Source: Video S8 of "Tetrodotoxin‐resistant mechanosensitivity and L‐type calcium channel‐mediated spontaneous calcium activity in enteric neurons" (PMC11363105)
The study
The authors image calcium in the enteric nervous system (ENS) of embryonic, fetal, early postnatal and adult mouse gut, explanted and without routine muscle inhibitors, and test drugs and mechanical stimulation.

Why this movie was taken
It is the control (no drug) recording of the pinch assay on E18.5 gut (duodenum, per the matching figure). Ht-PA::Cre; GCaMP6f mice express the calcium reporter (greyscale, brighter when calcium rises) in neural crest derivatives: neurons, glia and progenitors. A nylon thread in the lumen holds the gut against the dish. A blunt glass probe of about 0.3 mm gently pinches the wall by hand; the pinch time is not stated. Pinching can shift the sample or move it out of focus. Single panel, spinning disk confocal, 10x, 2 frames per second; printed clock 0 to 124 s. Scale bar 100 µm.

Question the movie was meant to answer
How, if at all, do ENS calcium signal and gut wall movement respond to a pinch, when and where?

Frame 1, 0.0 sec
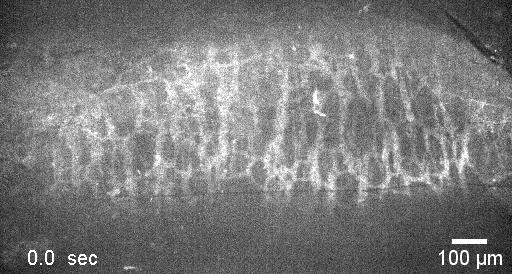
The enteric nervous system of this near-term duodenum is a sheet of neural crest-derived neurons, glia and progenitors lying in the gut wall among smooth muscle. Here the GCaMP6f-expressing cells form a mesh, probably mostly myenteric plexus: cords of ganglia run largely around the gut's circumference, joined by finer links, and enclose darker gaps filled by cells without the reporter, presumably including muscle.

In mature gut, stretch or distortion excites mechanosensitive enteric neurons, whose action potentials open voltage-gated calcium channels. Their interneurons and motor neurons then excite or relax muscle, classically contraction on the oral side and relaxation on the anal side. Smooth muscle can also contract without nerves, driven by its own electrical activity or by pacemaker cells, and in the fetus this muscle-driven motility appears before neural control. The pinch asks whether the fetal network is already mechanosensitive, how far its calcium signal spreads, and whether movement accompanies it. Muscle carries no reporter, so its activity must be read from displacement of the mesh.

The network now appears to be at baseline, with modest, uneven brightness that partly reflects cell density, expression and focus. One compact, angular structure is much brighter; it could be a cell with high calcium, or simply a strongly fluorescent object. A single frame cannot separate resting from active cells, and no pinch is evident.

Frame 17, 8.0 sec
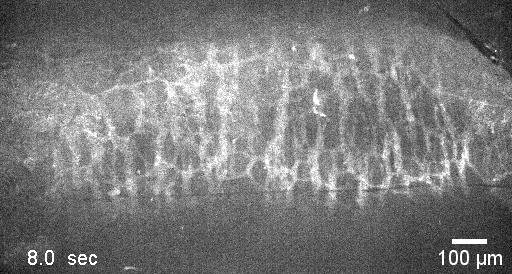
The fetal network stays at rest, with no synchronous calcium rise and no wave travelling along the ganglia over these eight seconds. The cords keep much the same relative brightness, and local changes are no larger than the frame-to-frame flicker. Brief, sparse firing in single cells could still be hidden in that noise at this magnification.

The compact bright structure holds its shape and intensity throughout. Action-potential calcium transients in enteric neurons usually rise and decay within seconds, so this is less likely to be one firing cell; a strongly fluorescent object or a cell with sustained high calcium fits better.

The wall is almost still. At one end of the segment, the fine links become slightly clearer and shift a little by 8 s, probably through a slight change of focus or slow muscle tone, without the mesh narrowing as it would in a clear contraction. No pinch is evident, so this serves as a quiet baseline for both calcium and movement.

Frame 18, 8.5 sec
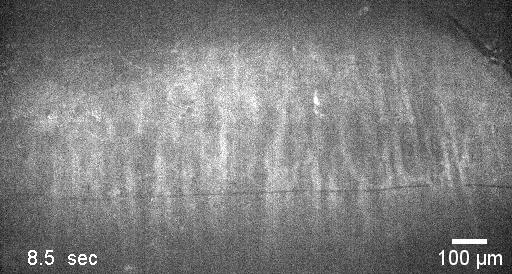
The wall is abruptly shifted in depth within half a second, most likely because the probe touches or presses the gut, although neither the probe nor a local indentation is visible. Fetal smooth muscle usually takes seconds to contract, so a change this fast across the whole segment points to an outside force; a refocus by the operator would look similar. The fine links and ganglion outlines wash out together, while streaks along the circumference persist, possibly because the focal plane now cuts nerve bundles running with the circular muscle.

The ganglia cannot yet be said to have responded: the haze and lost contrast come with the focus change and would hide a modest GCaMP6f rise or fall. No cord flares and no front travels along the gut. The compact bright structure stays fairly sharp and hardly moves as the mesh blurs, so it probably lies at a different depth from most ganglia, which favours a separate fluorescent object over a firing neuron.

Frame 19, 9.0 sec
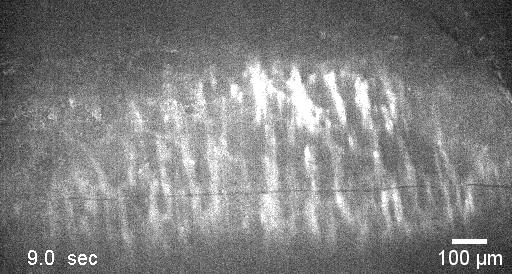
Several neighbouring ganglia now undergo a strong calcium rise, the first clear ENS response. Within half a second, four or five cords flare along one side of the gut over roughly 400 µm of its length, somewhat wider than the 0.3 mm probe. The mesh is still blurred, so refocusing cannot explain why these cords are far brighter than at baseline while those farther along the gut stay modest. The flare supports reading the 8.5 s shift as probe contact.

Distortion probably opens mechanosensitive channels in enteric cells. In adult mouse gut, some myenteric neurons fire directly when deformed, even with synapses blocked (PMC3388088), and another E18.5 gut from this study still lights up on pinching in tetrodotoxin, so sodium spikes are not required. Synaptic recruitment, glial responses or direct membrane damage may add to it, since the reporter marks all crest derivatives. The cords light up together, so no travelling front is resolved. Patches farther around the circumference are also brighter, but could be focus.

The wall is displaced and its cords tilt, most likely pushed by the probe; muscle contraction cannot be separated from that yet.

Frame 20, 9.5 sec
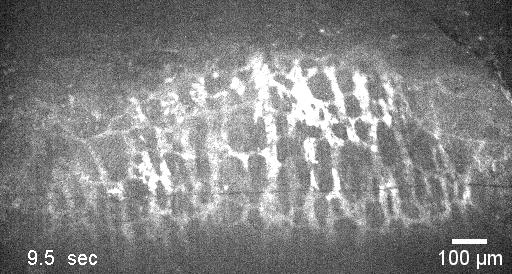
The calcium response now involves more of the network. The ganglia that flared first stay near saturation, and the links between them and stretches farther around the circumference have joined in. A separate group of ganglia, roughly 300 µm along the gut, also brightens, and a few small ganglia along the edge between the two groups do so more weakly. If the second group was recruited from the first, the signal covered this distance in about half a second, faster than the glial calcium waves described elsewhere and within reach of axons and synapses. The blur at 9.0 s could hide an earlier start, however, and direct distortion by the probe could have excited both groups at once. A fetal gut from this study that responds widely to a pinch in tetrodotoxin makes direct distortion the simpler reading.

Focus inflates the apparent spread, because the mesh sharpens only now. Yet links toward the far ends of the segment are now visible and remain dim, so the strong rise is regional and not simply refocusing.

The wall now lies about 125 µm from its resting place around the circumference, and the mesh is about 2% longer than at rest, so the probe has stretched it; no muscle contraction is evident yet.

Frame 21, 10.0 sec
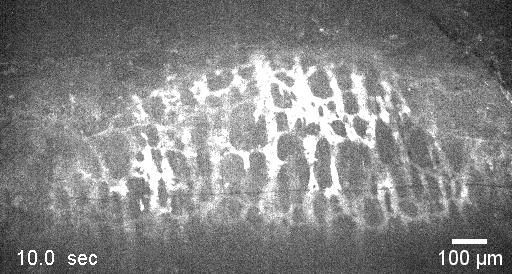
The ganglia are still in a strong calcium rise about a second after it began, and more of the network between them now takes part. The first cords stay saturated, and the central cord and its cross-links fill in to form one continuous lattice. The separate group further along the gut also strengthens, with neighbouring cords there now near saturation. GCaMP6f signal from a single brief burst would usually be starting to fade by now, so calcium is probably still entering or being released, with or without continued firing, though saturation hides the true peak.

Some of this gain is still focus, because the gap edges sharpen too. A few cords at the edge of the first flare nearest the dim end look thinner or slightly dimmer, which could be early decay or a changed depth. The far ends remain weak, so the response is still regional.

The wall is already moving back. Over this half second its two ends draw together by about 12 µm in all and the whole sheet returns several micrometres around the circumference, though it is still slightly longer than at rest. So early a movement, from a stretched start, suits elastic recoil better than muscle contraction.

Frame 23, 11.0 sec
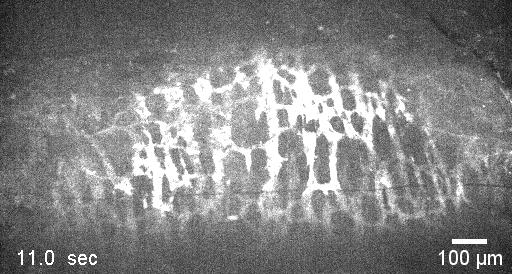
The enteric network keeps its strong calcium rise about two seconds after onset, and recruitment now continues mainly in the separate group farther along the gut. There, cords and cross-links fill in over this second, while the first group stays saturated and the link between two of its long cords completes by 10.5 s. This slower filling fits continued calcium entry, synaptic recruitment or a later glial contribution, though changing focus adds to it. No ordered front links the groups, and the far ends remain weaker. Some cords at the first group's outer edge thin or dim, but tilt could explain that.

The wall keeps shortening along its length: each end moves inward by roughly 12 µm. The mesh regains its resting length at about 10.5 s and by 11 s is roughly 1.5% shorter. Recoil of a stretched wall explains the first part; beyond the resting length, fetal muscle may be contracting, a plausible delay after the calcium rise. The movement runs smoothly through the resting length without a change of pace, so the two cannot be told apart here.

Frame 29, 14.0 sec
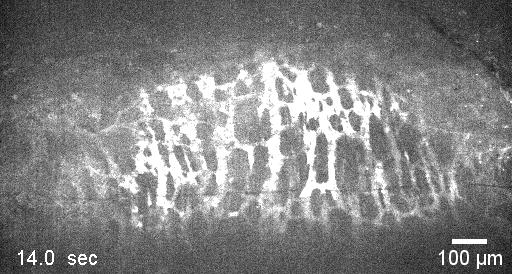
The network holds its high calcium about five seconds after onset. Recruitment tails off by about 12–13 s, the last to fill being small ganglia and links in the stretch between the two groups, mainly along one edge; the far ends stay weak. The long cords in both groups remain saturated, while some cords and cross-links in the first group look slightly thinner, which may be the start of decay. GCaMP6f fades within about a second after brief firing, and most mechanosensitive neurons of adult mouse gut fire only briefly when deformed (PMC3388088), so this plateau needs prolonged spiking, sustained calcium entry or release, or a slower glial contribution; lasting distortion or damage could maintain it.

The wall shortens well past its resting length. Both ends of the mesh draw inward by about 12–18 µm more, and by 14 s it is about 4% shorter than before the pinch, while its width around the circumference hardly changes. This slow convergence along the gut suits longitudinal muscle contraction better than the abrupt shift at 8.5 s, although continued recoil remains possible. Calcium rose first, but that order alone does not show neural control.

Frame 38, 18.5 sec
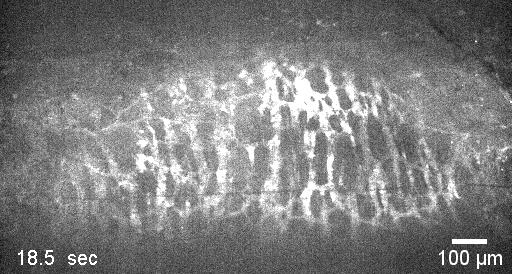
The enteric network is now recovering: calcium falls gradually from about 15–16 s, roughly six seconds after onset, and fastest in the last second or two. Gap edges stay fairly sharp, so this is mostly real decay rather than defocus. The separate group, which filled in late, loses most of its saturation and breaks into patches. The first group keeps a saturated core along one edge, while its long cords thin and dim unevenly along their length. Saturation could hide decay in that core.

GCaMP6f itself unbinds much faster than this, so the slow decline probably reflects calcium entry or firing that dies out cell by cell as pumps and stores clear calcium, with a possible slower glial component. The surviving core may mark the strongest stimulation, or sustained entry through distorted or damaged membranes.

The wall reaches its greatest shortening, about 4–5% below its resting length, at 16–17 s, and has barely begun to lengthen again by 18.5 s. The turn comes just as calcium starts to fall, which would suit weakening muscle drive, but a wall that has merely finished recoiling could turn at the same time.

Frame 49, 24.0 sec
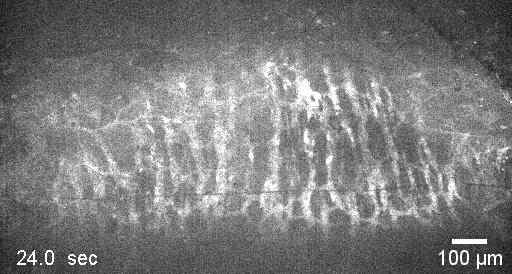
The enteric network keeps clearing its calcium, and by 24 s, about 15 s after onset, most ganglia are well below their plateau. The separate group loses its remaining bright patches first, mostly by 21 s, leaving dim, fairly even cords. In the first group, the lower cross-links and long cords fade more slowly, with only small bright spots left along them, probably single cells or small clusters still active or slow to clear calcium. The cords stay resolved, so defocus is not the main cause.

The saturated core shrinks steadily from its margins to a compact patch. This suits graded recovery, with the most strongly stimulated ganglia clearing last; it weakens widespread membrane damage as an explanation, though damage remains possible in the patch that persists. No cord flares again, so the network shows no second wave or rebound.

The wall begins to lengthen, but only by about 5 µm of the roughly 50 µm it had shortened, while most of the calcium clears. Wall length is therefore not following calcium closely; muscle tone may be relaxing slowly, or the resettled wall may be creeping back.

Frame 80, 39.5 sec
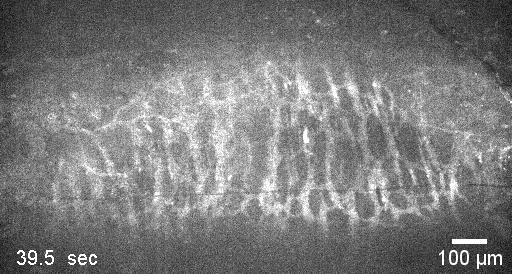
The enteric network completes most of its recovery here, about 20–30 s after the calcium rise began. The last saturated ganglia lose calcium mainly between 24 and 29 s and then sink to the level of neighbouring cords. Small bright spots on the long cords, probably single cells or small clusters, fade more slowly, until about 32–35 s, and a tiny spot or two in the former core are still bright at 39.5 s. After that the mesh is dim, uneven and nearly steady, as at rest. Pumps and stores are probably clearing the remaining calcium once entry stops.

Recovery of the core weakens my earlier suggestion of sustained entry through damaged membranes, though cells that burst and lost their reporter would also dim; only a later response could show that these cells still work.

One compact structure with a thin angled tail stays bright, probably the one seen at baseline, so it is not part of the pinch response.

No ganglia fire together again, and the wall does not contract. It lengthens slowly and smoothly by about 10 µm, and has now regained roughly a third of its greatest shortening.

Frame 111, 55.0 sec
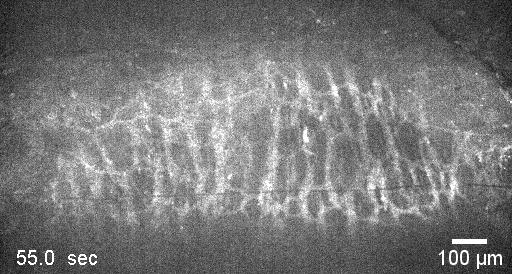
The enteric network stays at rest from 39.5 to 55 s, with no second shared calcium rise, no travelling front and no ganglion flaring as a whole. The lower cords may dim slightly, but by little more than the flicker, so any calcium left to clear is small. The pinch therefore evoked one transient response and did not start recurring network activity, at least up to about 46 s after onset.

A few single spots do change. One at the margin of the former core, beside the compact bright structure, brightens gradually, and another near one end shows for only a few seconds around 47–51 s. Each could be one cell raising its calcium, though a small change in depth could mimic either. This does not show whether the ganglia could respond again.

The wall makes no contraction. It lengthens by only another 4 µm or so and is still about 3% shorter than before the pinch, although calcium recovered long ago. Fetal phasic contractions usually relax within seconds, so so slow a return suits fading muscle tone or passive creep of the pinched wall better than a single phasic contraction.

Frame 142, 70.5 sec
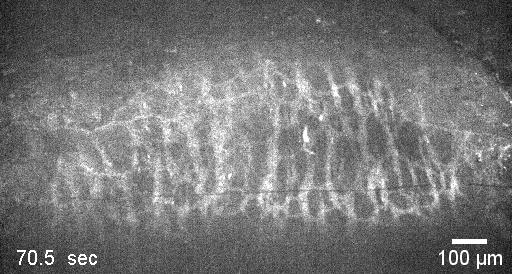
The enteric network remains at rest, now about a minute after the pinch response began: no ganglia brighten together and no front travels along the gut. The late, slow calcium waves that glia can carry in other preparations would have had time to appear by now, yet none is seen, so the response looks like a single evoked event without an after-discharge. The small spot at the margin of the former core keeps brightening and levels off by about 70 s; a single cell holding raised calcium could do this, as could a slow change in its depth, and its neighbours do not join it. Silence and refractoriness cannot be told apart here without a second stimulus, although another E18.5 gut from this study responds again to a second and a third pinch.

The wall also stays quiet. The mesh ends creep outward by only about 2 µm, and some fine links and cords change in clarity, mostly toward one end, as a slight change of depth would produce. No phasic contraction passes through, although no routine muscle inhibitor was used. So smooth and slow a lengthening favours creep or fading tone over rhythmic muscle activity.

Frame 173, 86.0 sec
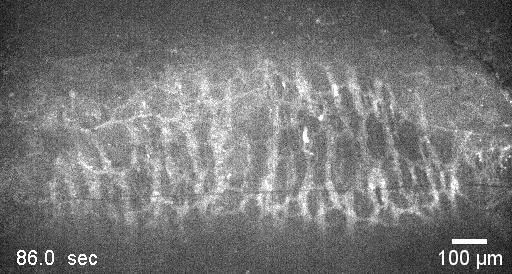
The enteric network stays at rest from 70.5 to 86 s: no ganglia brighten together and no front travels along the gut. The steady, uneven glow that remains is probably resting calcium together with differences in reporter expression and cell density. The spot at the margin of the former core holds its raised level, while a tiny spot left over in the former core finishes fading by about 80 s, so a few cells may return to rest much later than the network, unless they only shifted in depth. Roughly 77 s after onset, the response remains a single evoked transient, and this fetal stretch shows no spontaneous shared activity strong enough to see at this magnification. Rest, refractoriness and lasting impairment after the pinch still look the same without a second stimulus.

The wall makes no clear contraction. It lengthens by another 4 µm or so, mostly as the fine links and nearby cords toward one end drift outward, and about half of the greatest shortening is now undone. With no calcium change beside it, this slow movement suits creep or fading tone in the muscle, which needs no nerve activity, together with slight drift.

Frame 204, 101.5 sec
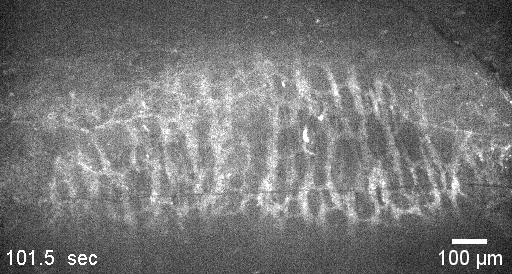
The enteric network stays at rest from 86 to 101.5 s, about 92 s after the pinch response began. No ganglia brighten together and no front travels along the gut; the one raised spot at the margin of the former core stays level, and other spots vary only within the flicker. The mesh also shows no slow upward creep in brightness, as might be expected if many pinched cells were failing to control their calcium. The cords keep their outlines and their dim glow, so most cells have probably kept their reporter. Both points weaken widespread lasting injury, but they do not show that the network could respond again.

The wall makes no contraction. The cords and the large gaps between them keep their arrangement, and the mesh lengthens by only another 4–5 µm, with both ends drifting slightly outward. Near-term muscle can contract without nerves, but no such rhythm appears in this stretch, perhaps because of the holding thread, the recent pinch or simply a quiet period.

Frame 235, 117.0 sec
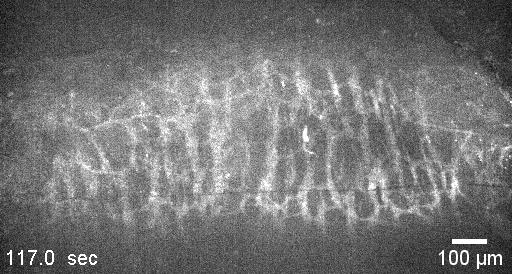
The enteric network stays at rest from 101.5 to 117 s, about 108 s after the pinch response began, with no shared calcium rise and no travelling front. One small spot beside the cords near one end is bright at 104 s, fainter at 106.5 s and gone by 109 s. It rises within about two seconds, decays more slowly and keeps its place and outline, which suits a single neuron or glial cell briefly raising its calcium better than a drifting particle, though a passing change in depth is not excluded. Its neighbours do not brighten with it, so it recruits no visible network activity. The spot at the margin of the former core, raised since about 70 s, starts to fade after about 111 s.

The wall shows no contraction. By 117 s some cords look thinner, and the fine links and the small loops along one edge are better resolved, without any narrowing of the mesh. A slight change of focus explains this better than falling calcium. One end's fine links drift outward by about 3 µm while the other end holds, so the slow lengthening has almost stopped, with the mesh still about 1.5% shorter than before the pinch.

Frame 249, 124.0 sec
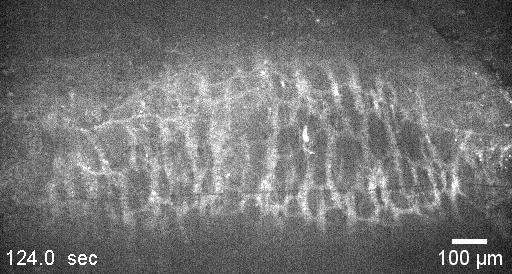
The enteric network as a whole stays at rest to the end of the recording, about 115 s after the response began, but one cell or tight cluster now probably raises its calcium alone. At the end of a long cord near the mesh edge, a small spot emerges by 118 s, stays bright from about 118.5 to 122.5 s and is fading, though not quite gone, at 124 s. It stays in place while neighbouring cords hold their brightness, which favours a calcium transient over drift or refocusing. Lasting several seconds, it suits a burst of firing or a glial transient better than one action potential. Its neighbours do not follow, so it does not restart the network; whether it is spontaneous or a late effect of the pinch is unknown. The spot at the margin of the former core, by contrast, sinks to the level around it.

The wall makes no contraction, and its length no longer changes. This recording therefore shows one strong regional calcium response that recovered, and a wall that shortened by 4–5% along its length within about eight seconds of the pinch, then regained roughly two-thirds of that over the rest of the recording, with muscle and passive recoil not separated.

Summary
The enteric network in this fetal gut is quiet but ready to respond. Its ganglia and links showed no shared calcium activity from 0 to 8 s. At 8.5 s the wall jumped, most likely at probe contact, and by 9.0 s neighbouring ganglia had a strong calcium rise. A second group about 300 µm along the gut joined by 9.5 s, and cross-links and ganglia between the groups filled in until about 12–13 s. The far ends stayed weak. Distortion probably excited the cells directly: a gut from this study responds to pinching in tetrodotoxin, and some adult mouse myenteric neurons fire when deformed even with synapses blocked (PMC3388088). Synaptic spread is possible, and the reporter cannot separate neurons from glia. Calcium held near a plateau until about 15 s and fell unevenly, with a bright core still present at 18.5 s. Most of the network was back to rest by 35–39 s. It made no second shared response up to 124 s, although a few spots brightened alone, most clearly at about 102–109 s and from 118 s.

The wall, whose muscle carries no reporter, stayed displaced by roughly 100 µm around the circumference. Along its length it was stretched about 2% at 9.5 s, shortened to 4–5% below its resting length by 16–17 s, then slowly lengthened.

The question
The movie answers this partly. The calcium answer is fairly clear: a strong, regional ENS rise begins within about half a second of the presumed pinch (9.0–9.5 s), lasts through 18.5 s and is gone from nearly all ganglia by 39.5 s. The pinch time is inferred and the probe is not visible, so exact latency and distance from contact remain unknown.

The movement answer is weaker. The abrupt shift by 9.5 s is probably passive, and the shortening up to about 10.5 s is recoil from stretch. The further shortening passes the resting length without a change of pace and reverses slowly: about a third by 39.5 s, half by 86 s and two-thirds by 117 s. A longitudinal muscle contraction that relaxes slowly would do this, and so would a soft wall resettling after being pushed. In the repeated-pinch recording, the third pinch also stretches the wall and is followed by slow recoil. No ring-like narrowing and no phasic contraction is seen.

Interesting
1. Two ganglion groups flare nearly together while much of the tissue between them is dimmer (9.5 s). This could mean the pinch distorts two places, or that long axons recruit distant ganglia. The pattern is fairly certain, the cause is not; the response in tetrodotoxin favours distortion. Faster imaging with a visible probe, comparing the same gut before and after tetrodotoxin and synaptic blockers, would separate these.

2. Ganglia recover at different rates, with a core along one edge clearing last (18.5–29 s). Stronger stimulation, slower glial calcium or reversible injury could explain this. I am confident of the order, although saturation hides the peaks. Another E18.5 gut from this study responds to a second and a third pinch, which speaks against lasting injury in general. Neuron- or glia-restricted reporters, dimmer exposure and a dye for membrane damage would test it here.

3. Single cells or tight clusters probably raise their calcium alone, two of them for several seconds (about 102–109 s and from 118 s) and one at the margin of the former core for tens of seconds (about 45–115 s). They may be spontaneous fetal activity or a late effect of the pinch. My confidence is moderate for the two brief events, lower for the slow one, which depth could mimic, and low for the cause. Higher-magnification recordings with and without a pinch would tell.

4. Wall length recovers far more slowly than calcium (16–124 s). Slowly fading muscle tone or passive creep could explain this. I am confident of the time course and unsure of the cause. Pinching with smooth muscle blocked would tell.

